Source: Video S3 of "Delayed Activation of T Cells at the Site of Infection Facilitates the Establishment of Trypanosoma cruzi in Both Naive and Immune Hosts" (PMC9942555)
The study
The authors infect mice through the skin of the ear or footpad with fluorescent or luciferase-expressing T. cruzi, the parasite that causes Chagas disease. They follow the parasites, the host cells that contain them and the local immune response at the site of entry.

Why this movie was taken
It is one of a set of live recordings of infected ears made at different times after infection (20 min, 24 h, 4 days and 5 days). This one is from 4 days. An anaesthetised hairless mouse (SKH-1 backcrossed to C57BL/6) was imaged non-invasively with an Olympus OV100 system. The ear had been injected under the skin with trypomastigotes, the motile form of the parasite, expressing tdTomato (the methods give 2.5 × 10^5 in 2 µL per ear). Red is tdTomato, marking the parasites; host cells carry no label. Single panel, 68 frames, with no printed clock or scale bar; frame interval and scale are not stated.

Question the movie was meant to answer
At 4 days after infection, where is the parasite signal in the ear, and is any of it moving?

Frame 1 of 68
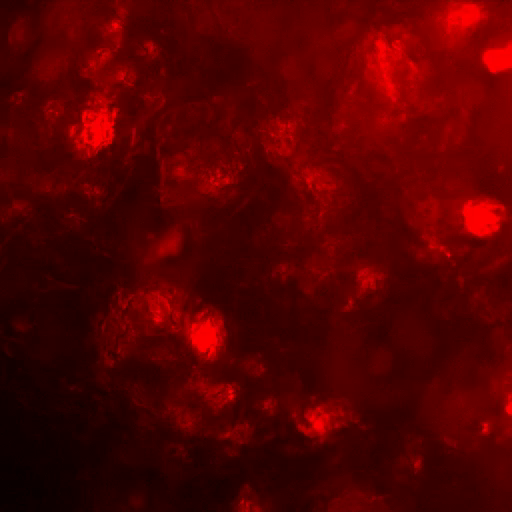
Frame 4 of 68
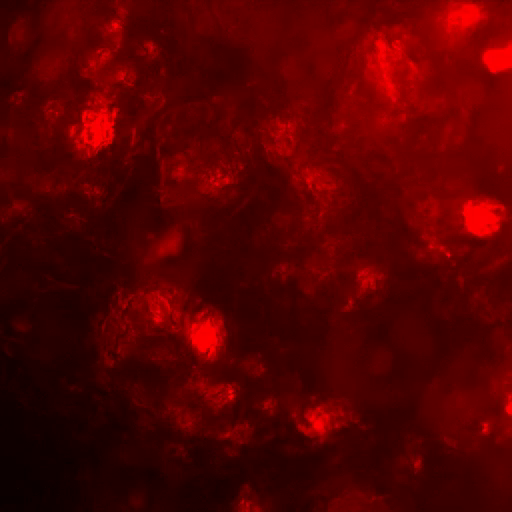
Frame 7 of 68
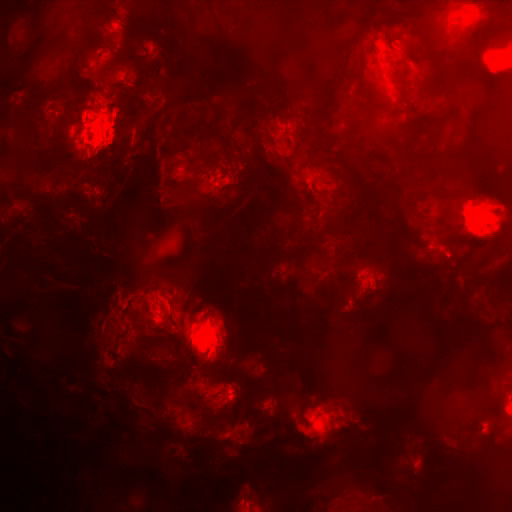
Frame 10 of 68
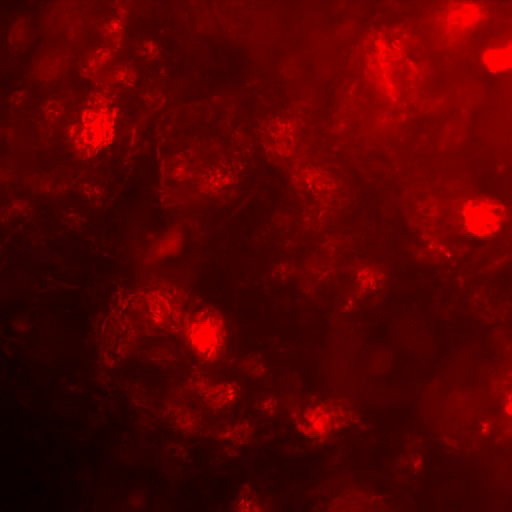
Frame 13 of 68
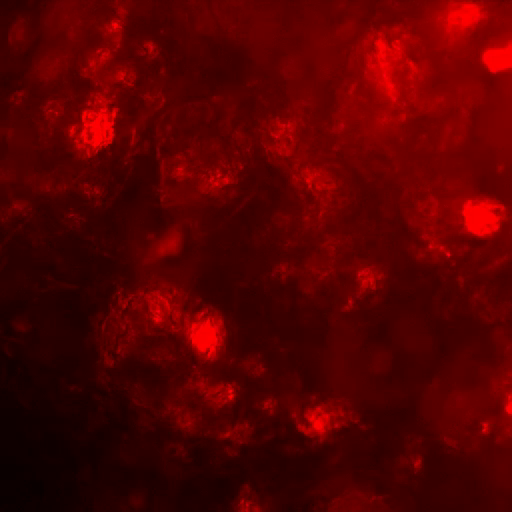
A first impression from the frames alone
A tethered strand keeps returning to the same few shapes without moving away. Seen: the strand bends, forms a hook or side arm, and repeatedly regains a bead at the same end (separate bead at frame 20, merged at 21, bead again at 38, 46-49, 53, 58-59, still changing at 68). Equally detailed patches stay still. Known: a trypomastigote beats a long flagellum; an amastigote has only a very short one. Inference: returning to the same conformations around one point suggests a motile parasite anchored at one end or enclosed in a tight space, rather than one searching the tissue. That could be a newly formed trypomastigote in an intact host cell, or one snagged in collagen. Blood cells passing in a capillary could also make a local pattern flicker.

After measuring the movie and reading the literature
Parasite signal wriggles in place at day four
In one video of one mouse ear four days after infection, a small patch of glowing parasite material (3 of 74 bright patches behave this way) keeps changing shape without leaving its spot; the authors already report movement in this video, and the added claim of a tethered strand cycling through a few set shapes is not borne out.

T. cruzi trypomastigotes enter skin cells, become amastigotes, multiply for about four days, then become swimming trypomastigotes that burst the host cell. Does a patch in this day-4 movie show one, tethered and cycling through a few shapes?

Tests that failed or cannot be run come first. If the strand revisited a few shapes, distant frames would often match closely. Simulated switching among three to eight shapes gives a return ratio of 0.27-0.39; the strand gives 0.69, as for continuous fluctuation with many independent parts. A tether, an intracellular position and the life stage cannot be tested without membrane and vessel labels, and there is no uninfected ear or second 4-day animal.

The motion itself is real. Tissue drift is at most 0.12 px and the patch varies about 4.5 times more than the field median. Of 74 bright clusters, 3 are clearly active, including this one, and 4 are borderline. Its changes are not synchronised with still patches or the second active patch, nor with the 4-frame compression cadence. Its centroid wanders only 0.3 px. A bead is brightest at the same end in 24 of 68 frames, in clustered runs, though it may brighten there rather than move. The file is tiny, so hooks and side arms a few pixels wide should not be trusted.

The other movies give context, one per time point. At 20 min many parasites move, at least one while staying local. At 24 h nothing comparable appears: the strand's own fluctuation, added to that movie, is recovered in 15 of 15 placements, above the movie's own maximum (z 7.4-9.6 against 6.0 at a static-looking spot). At 5 days a free trypomastigote swims a long loop. This order fits new trypomastigotes confined in host cells, but that is inference. The 20-min movie shows that staying local does not prove an intracellular position, and a snagged extracellular parasite is not excluded.

The source paper already cites this video for apparent movement of intracellular trypomastigotes within soon-to-be-disrupted host cells. Figures 1-5 and 7 add no motion data. The nearest other paper shows vigorous trypomastigote movement before rupture in culture; amastigote flagella also beat inside cells, so such motion is not proof of trypomastigotes.

Conclusion: a genuine in-place motion in one patch, already reported by the authors. Repeated shapes are contradicted and the tether is unproven. Interest is low.

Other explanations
(1) Extracellular trypomastigote snagged in matrix, about 15%. For: one patch at 20 min stays local while changing shape. Against: centroid SD at 20 min is 0.7-12 px in five patches versus 0.3 px here, though the bright surround damps the latter; the authors report no free motile parasites from 24 h to about day 4. Not excluded.
(2) Amastigotes: flagellar beating (about 0.7 Hz) or jostling, about 10%. For: only a few pixels really change, and brightness may flicker in place. Against: these flagella are short, and the movie's resolution is coarse.
(3) Blood flow, interstitial flow or a migrating host cell modulating signal, about 8%. For: no vessel label; cannot be tested. Against: no travelling line in the variance map, patches not synchronised.
(4) Compression or focus artefact, about 7%. For: very small file; 4-frame cadence in the global mean. Against: still textured patches change 4.7x less, bead frames do not follow the cadence. Compression probably shapes the apparent hooks.

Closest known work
PMC9942555 (source, passages opened): same movie, same conclusion in words, not quantified.
PMC8262949 (nearest other paper; passages opened): intense movement of trypomastigotes inside host cells with intact membrane just before egress; same phenomenon, but labelled Vero cells in culture rather than skin.
PMC10128032 (passages opened): amastigote flagella beat at 0.69 +/- 0.30 Hz inside cells; a rival cause, in culture.
PMC7112235 (passages opened): trypomastigotes share host cells with dividing amastigotes; live imaging in culture only.
PMC8878313 (passages opened): intravital imaging at 3 days in hamster cheek pouch; passages concern microcirculation.
PMC7522242 (title and abstract only): swimming patterns in vitro.
Left as new: only a number for the in-place motion (3 of 74 clusters; centroid SD 0.3 px).

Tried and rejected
Phase-randomised surrogates for recurrence: dropped because an injected three-state signal was not told apart (0.436 vs 0.405-0.454); replaced by amplitude-matched simulations that separate discrete from continuous motion. Those use smooth random patterns on one still patch, so the number of degrees of freedom is only indicative. A silhouette slightly above surrogates (0.342 vs 0.266-0.319) is not evidence for states: a still control also exceeded its range (0.483 vs 0.35-0.453).
The 24-h criterion 'no position above 3x median SD', used in my first report, is withdrawn: the injected strand reaches only 1.9-2.4x there, so it would have been missed. The z criterion has power and is used instead.
First crop was the wrong place; (175,172) and (365,275) did not match the bead frames. The rim of the bright cluster at (480,215) was not used. Beat rate in seconds not possible (no clock). In-place movers at 5 days unreadable.

